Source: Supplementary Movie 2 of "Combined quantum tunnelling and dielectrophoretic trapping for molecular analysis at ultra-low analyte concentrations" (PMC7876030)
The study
The authors make a standalone probe from a double-barrelled quartz capillary pulled to a nanoscale tip, with two carbon electrodes coated with gold and separated by a nanometre gap. They use it to detect nucleotides, DNA and proteins electrically, and test whether an alternating (AC) electric field at the tip acts on molecules in solution by dielectrophoresis (DEP).

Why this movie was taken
It is part of the fluorescence tests of DEP. There are no cells: the sample is lambda DNA in solution, and the text describes it as labelled with the fluorescent dye YOYO-1, so bright signal reports DNA. It is a single greyscale panel. The AC field is turned on and off during the recording; the text gives 10 V peak-to-peak and 100 kHz for this DNA test. The first and last frames carry no clock, scale bar, field on/off label or mark for the probe tip, and frame interval and pixel size are not stated.

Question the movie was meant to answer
Does switching the AC field at the probe change where the DNA is or how it moves, and if so, where in the field of view?

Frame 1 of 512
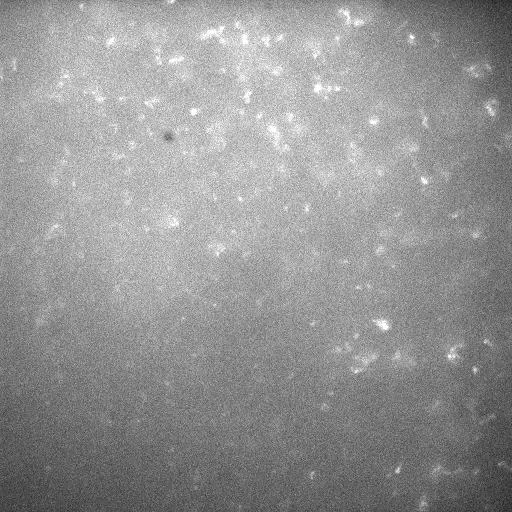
The sample is lambda DNA, a 48.5-kilobase double helix, in solution and carrying YOYO-1, a dye that becomes strongly fluorescent once it binds between base pairs. Free in solution, such a molecule is known to be a constantly writhing random coil about a micrometre or two across, although fully stretched it would exceed 16 µm. Its phosphate backbone is negative and surrounded by mobile counterions. A 100 kHz field reverses too fast to carry the charged DNA steadily toward either electrode, but it polarises the counterion cloud, and a steep field gradient at the tip can then pull the molecule toward the strongest field. The experiment asks whether that pull beats Brownian motion, and over what distance. Field-driven fluid flow could also move DNA.

At this moment the DNA is dispersed, with no single focus of accumulation. Compact spots are probably coils, while irregular clumps and short beaded strings may be partly extended molecules or several stuck together. Blurred patches and haze suggest more DNA above and below the focal plane. Discrete DNA is denser on one side of the field, but uneven illumination may exaggerate this. Nothing identifies the tip, and one frame cannot reveal motion or whether the field is on.

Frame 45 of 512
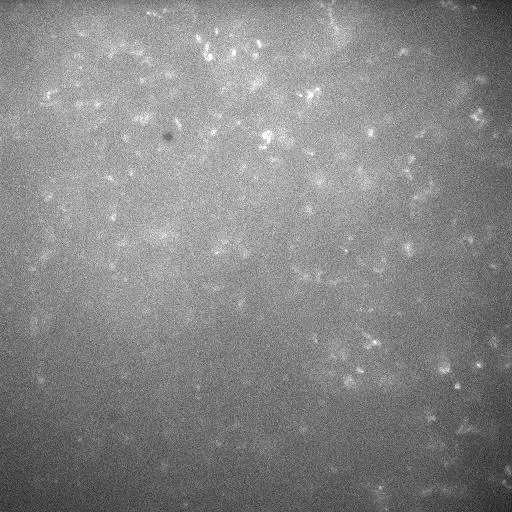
The DNA stays dispersed for nearly the whole interval, then the solution around mid-field starts to move abruptly in the last image. Until about frame 43 its molecules and clumps writhe, pass in and out of focus and share a slow drift that is nearly the same everywhere and changes direction, so they end close to where they began. Such parallel wandering is better explained by weak flow of the solution, or slow movement of the sample, than by attraction to one point. The fixed dark spot, which DNA passes without gathering, is probably dirt in the optics, so it cannot rule out sample movement.

On top of this drift, thermal motion probably keeps reshaping the DNA: one clump repeatedly compacts and spreads, and another draws out into a thin, crooked strand. Slight shear could also stretch a strand.

At frame 45 this changes in one step. DNA on both sides of mid-field jumps the same way, several times faster than DNA near the edges of the field, and the whole field dims slightly. A local flow that starts so suddenly suggests that the AC field has just been switched on at a tip lying at mid-field. No bright focus of DNA has formed yet.

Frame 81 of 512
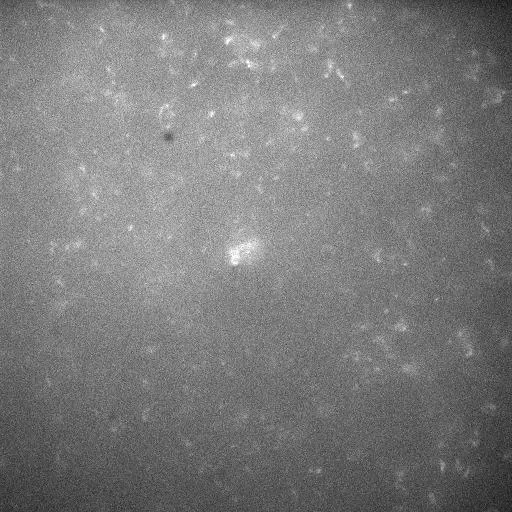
DNA has been captured at one place while a fast local flow ran through it, and the capture stopped when the flow stopped. From frame 45 to about 63, DNA on one side of the site converges on it and DNA on the other side streams away, about five times faster near the site than at the edges of the field. Two spots appeared by frame 51, drew out into a short chain along the flow by 56, and grew into a two-lobed mass. Its signal levelled off at about frame 65, just as the flow ceased within one or two images.

This fits the AC field being on from about 45 to 64. Passage straight through the site is not attraction from all sides, so the moving DNA is mostly carried by field-driven liquid. The captured DNA nevertheless stayed put against that current, so something held it; positive DEP at the electrode edges is the likeliest force. The spots lie about three coil-widths apart, probably too far to be the two sides of a nanometre gap, so they may be separate clusters.

The reach of the flow is long: clumps several mass-widths upstream speed up toward the site, so flow probably supplies much of the catch. Since about 65 surrounding DNA has returned to slow, uniform drift, and the mass is being kept without growing, probably with the field already off.

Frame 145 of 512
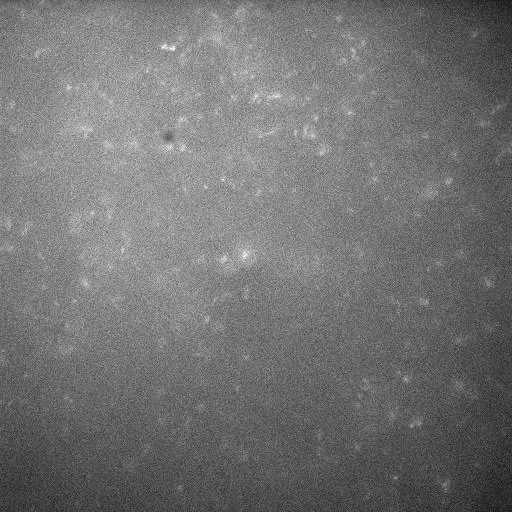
The loosely kept DNA has been swept off the tip by a sudden return of the local flow, and a new catch is already starting. Until about frame 133 the mass kept almost all its signal, but it was not rigidly anchored: it wandered in step with the surrounding drift, at about half its speed, and its brightest part faded slightly from about 124 as it became more granular. That suits coils with the field off, spreading slowly by Brownian motion and perhaps entangled or in slower liquid beside the probe.

Between frames 133 and 135 DNA around the tip abruptly began to stream again, converging from one side and leaving on the other as in the first capture, and the field dimmed in the same step. Roughly two-thirds of the mass's signal was gone by about 141, and a faint haze moved away downstream. This is a flush by field-driven flow, so the field has probably been switched on again; Brownian dispersal alone would not be so abrupt or so directional.

The two compact spots at frame 145 are more than leftovers. They have brightened since about 141, and one lies exactly where a spot formed in the first capture, so trapping has probably resumed at the same electrode edge.

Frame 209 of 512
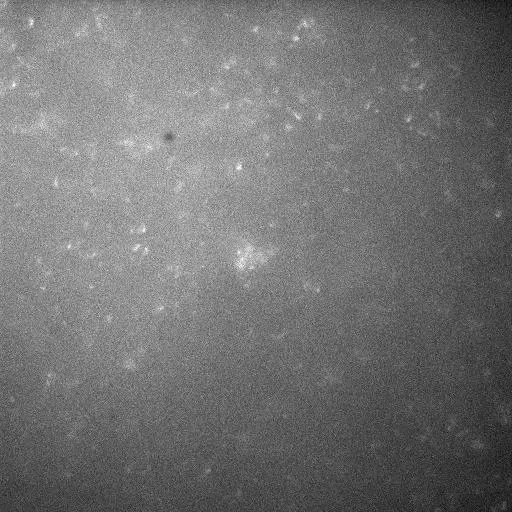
The trap has filled a second time under the fast flow, and since the flow stopped the catch has been loosening. The two spots grew steadily to about frame 167 while DNA upstream converged on the site and DNA downstream streamed away. One thin strand can be followed: from about 159 to 165 it is drawn in from upstream, joins the mass end-on and is taken up. The spot nearest the first capture point never moved in that current, so a holding force, probably positive DEP, acts together with field-driven delivery.

At about frame 168 the through-flow ceased, so the field was probably switched off. The mass was brightest soon afterward, around 177 to 183, then broadened into a dimmer patch in which separate grains, probably individual coils or small clusters, can be made out. Its peak brightness fell by about a third while its total signal hardly changed, as expected if coils are spreading rather than leaving.

The patch also began to creep with the general drift, at about half the speed of free DNA, which it had not done under the fast flow. The DNA is therefore no longer pinned, but entanglement, partial adsorption or slower liquid beside the probe still keeps it near the tip. A weak remaining force is not excluded.

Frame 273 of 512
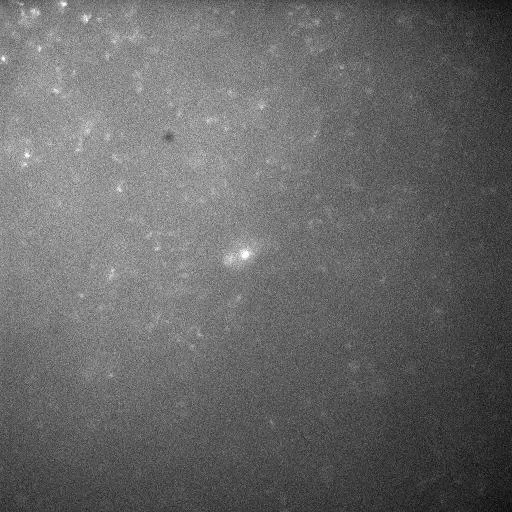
The fast flow has returned, sweeping away much of the second catch and building a third at the same point. Until about frame 231 the patch kept loosening into separate grains and drifting slowly with its surroundings, with most of its DNA still present, which fits the field being off and Brownian motion spreading the coils.

Between frames 231 and 233 DNA around the tip suddenly streamed through again, and nearly half of the patch's signal vanished in that one step. A strand and a few grains can be seen leaving downstream by 235. By then a small, intense core had appeared at the position of the earlier trapped spots. It brightened quickly to about 257 while a fainter lobe built up on its upstream side, and the total signal has more than doubled since 235.

Onset of flow, flushing of loose DNA and capture at one fixed point coincide for a second time, so the AC field was probably switched on at about 232. Some lingering coils may have seeded the core, but continuing growth needs fresh DNA, and clumps upstream now visibly run toward the tip. The unequal lobes could mean that one electrode edge has the steeper gradient, or that the other lies out of focus.

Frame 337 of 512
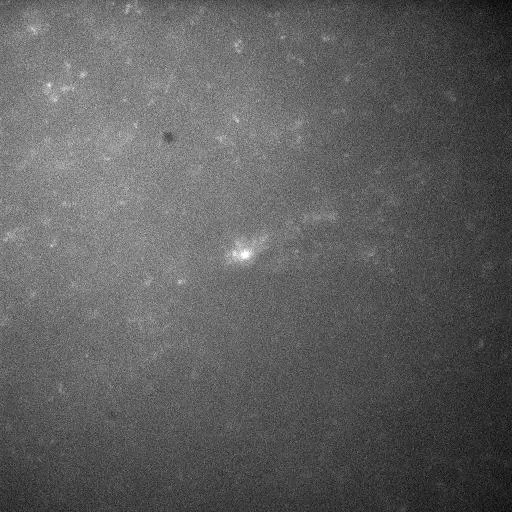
The trap is still filling, with the flow running through it for the whole interval, so the field is probably still on. The core has stayed at the same spot since frame 273 although DNA just upstream and downstream keeps moving past several times faster than DNA near the edges of the field. Only a real holding force, DEP or adsorption, could keep it there. The mass's total signal has risen by about a fifth, so captures outnumber losses.

The DNA around the core is continually rearranged. It drew into short streaks by frame 284, bunched into several bright lobes at 305, then lengthened again. A stuck aggregate alone would not reshape like this; more likely some coils are held at the steepest gradient, or adsorbed there, while others are loosely trapped, stretched by the current and exchanged around them.

From about frame 316 a faint tail points away from the core on its downstream side, and by now a separate diffuse patch lies beyond it. Since DNA on that side is moving away from the tip, the tail is probably captured DNA being peeled off the trap's edge, or coils carried past it. The converging stream on the other side remains the likely supply, so this interval shows delivery, holding and leakage together.

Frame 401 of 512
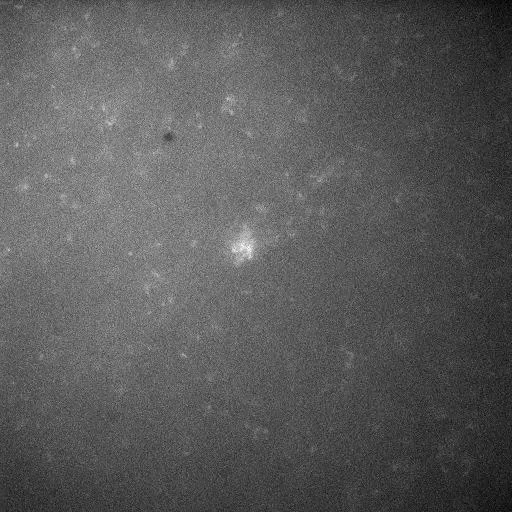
The fast flow has stopped, and the third catch is now relaxing rather than being fed. Between frames 339 and 341 DNA on both sides of the tip fell back to the same slow, wandering drift as the rest of the field, which suggests that the AC field was switched off at about 340. The streaked, lobed mass became a rounder blob within a few images, as stretched coils would if the current stopped pulling on them.

The DNA did not scatter at once. The bright core lasted until about frame 373, then dimmed and spread into a broader cluster of grains, probably separate coils or small clusters, while the total signal changed little. The mass also began to follow the general drift at less than half its speed, having ignored much faster motion before. It is therefore no longer firmly pinned, and little of the core can have been fused or permanently adsorbed. Brownian motion is probably loosening coils that are still crowded and perhaps entangled.

Faint DNA grains form a broken trail from the tip toward the diffuse patch. They lie on the former downstream side, so they are probably DNA shed while the flow ran and now left to drift, although no single coil can be traced out of the mass.

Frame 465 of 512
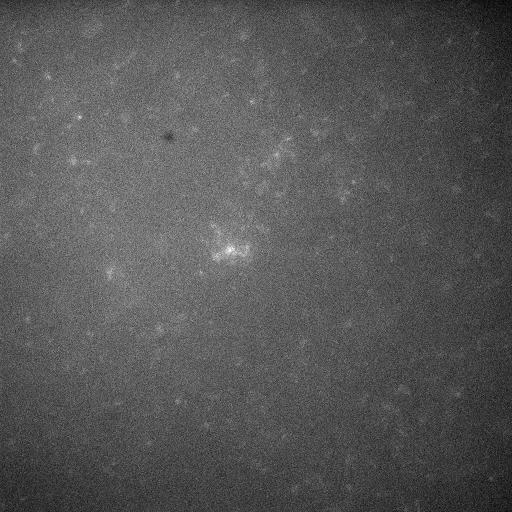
The third catch is still loosening slowly, with no sign that the field has come back. DNA around the tip has shown only the general drift, whereas each earlier capture came with a fast stream through the site. The concentrated DNA is therefore probably a leftover of the previous capture, and only a modest part of its signal has been lost in this interval.

The coils kept rearranging, with a brighter core at about frame 412, separate grains at 422 and a core with a diffuse fringe at 433 to 444. By now they have spread sideways into an irregular, branched cluster around one bright spot. Such slow spreading suits crowded coils diffusing apart. Entanglement with one another, or partial sticking to the probe, would help explain why they remain together.

The mass is clearly not pinned. The drift reversed more than once, and the mass followed it at about half the speed of free DNA. From about frame 444 a stronger drift the same way across the whole field carried the bright part sideways, away from its capture point, while a clump beside it moved farther. Slower liquid close to the probe or a surface, or tethering by a few molecules, could make it lag. Other DNA shows no convergence, so there is no fresh capture.

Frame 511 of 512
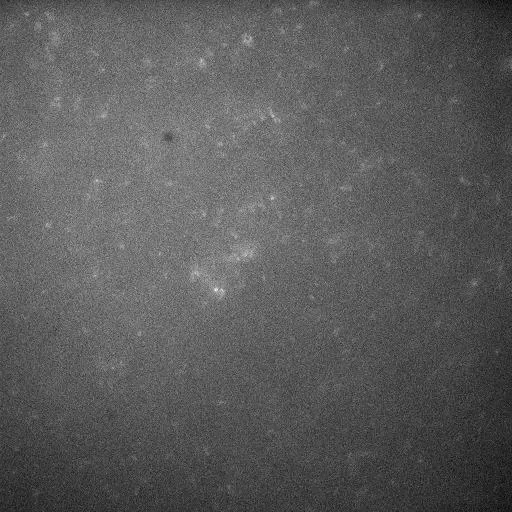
The third catch is finally coming apart, and moving liquid is doing most of it. The bright core gave way to a broad granular band by about frame 473, then opened into a cup-shaped outline at 488. From about 485 to 500 DNA everywhere in the field ran the same way, crosswise to the earlier capture flow and faster than at any time before. The mass was dragged along, lagging behind the free DNA, and from about 496 it was split into thin, loosely linked patches, some well beyond the capture point. More than half of the signal close to that point went during this surge.

Because the movement is nearly uniform, with no converging and diverging sides, it is not the tip-centred stream seen during the captures. Bulk flow or a movement of the sample is more likely, and it implies that little or no DEP force was left to resist it. The surviving links may be entangled or partly adsorbed DNA.

The recording ends without a fourth capture. Three times a stream through the tip began and ended abruptly, DNA piled up only while it ran, and the mass resisted the current only then. That supports switchable trapping by DEP aided by field-driven flow, though no field marks confirm it.

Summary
Lambda DNA in solution is a flexible, negatively charged coil whose counterion cloud polarises in an AC field. A steep field gradient can then hold it at an electrode edge against Brownian motion and flow. YOYO-1 reports where the DNA collects.

The frame interval is not given, so times are frame numbers; each image is shown for two frames, so switches are timed to about two frames. DNA was dispersed and drifting slowly until about 43. Three times a fast stream then ran through one mid-field site, probably the probe tip: frames 45–64, 133–168 and 232–340. During each, DNA converged from one side and left on the other, and a mass grew at the same fixed point. Between streams the surrounding DNA drifted nearly uniformly, and the mass stopped growing, loosened and drifted at about half the speed of free DNA. The return of the stream at 133 and 232 flushed away much of the loosened mass before refilling began. The third catch relaxed from about 340, crept sideways from 444, and was pulled into linked patches by a field-wide surge at about 485–500.

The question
The movie answers it, subject to one inference. Two states alternate abruptly, and they change both where the DNA is and how it moves. With the stream running, DNA accumulates at one point and is pinned there while its neighbours move past; without it, DNA is retained only loosely and spreads. Capture is confined to the tip, but the motion reaches several mass-widths to either side, about five times faster near the tip than at the field edges.

No frame marks the field or the tip. The streaming periods are read as field on because capture happens only then. The stream itself is not simple DEP, which would draw DNA in from all sides. Other AC devices drive liquid by electrothermal flow at 10 kHz–1 MHz [PMC10145383] and by AC electroosmosis, seen around 100 kHz at sub-micrometre electrodes [PMC12412179]. DEP probably does the holding, and flow much of the delivery. Switching off alone gave slow loosening; the quick clearances came with the stream's return or with bulk movement.

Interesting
1. Retained DNA followed the drift at about half speed after each stream stopped, but not while one ran. Entangled coils, lambda's 12-base cohesive ends, partial adsorption or slow liquid beside the probe could explain this. Confidence in the two states is high; in any one cause, low. Test by blocking the ends with complementary oligonucleotides, passivating the probe and logging the field.

2. The third catch kept a fixed core while its surroundings formed streaks and lobes and shed a downstream tail (273–337). This suggests a tightly held pool beside a looser, exchanging one. Confidence is moderate for leakage, low for exchange. Test by bleaching the mass and watching recovery, or by mixing DNA in two dyes. Varying frequency and buffer conductivity would help separate DEP from the two kinds of flow.

3. The surrounding DNA dims, and countable bright spots fall steadily from about 100 to about 20, through both states. Bleaching, photocleavage, drift or defocus could explain this; confidence in any one cause is low. Photodamage of YOYO-1-stained DNA is a recognised concern [PMC5687005], and shorter molecules would be harder to trap. Test with field-off controls, lower light, oxygen scavengers and gel sizing.

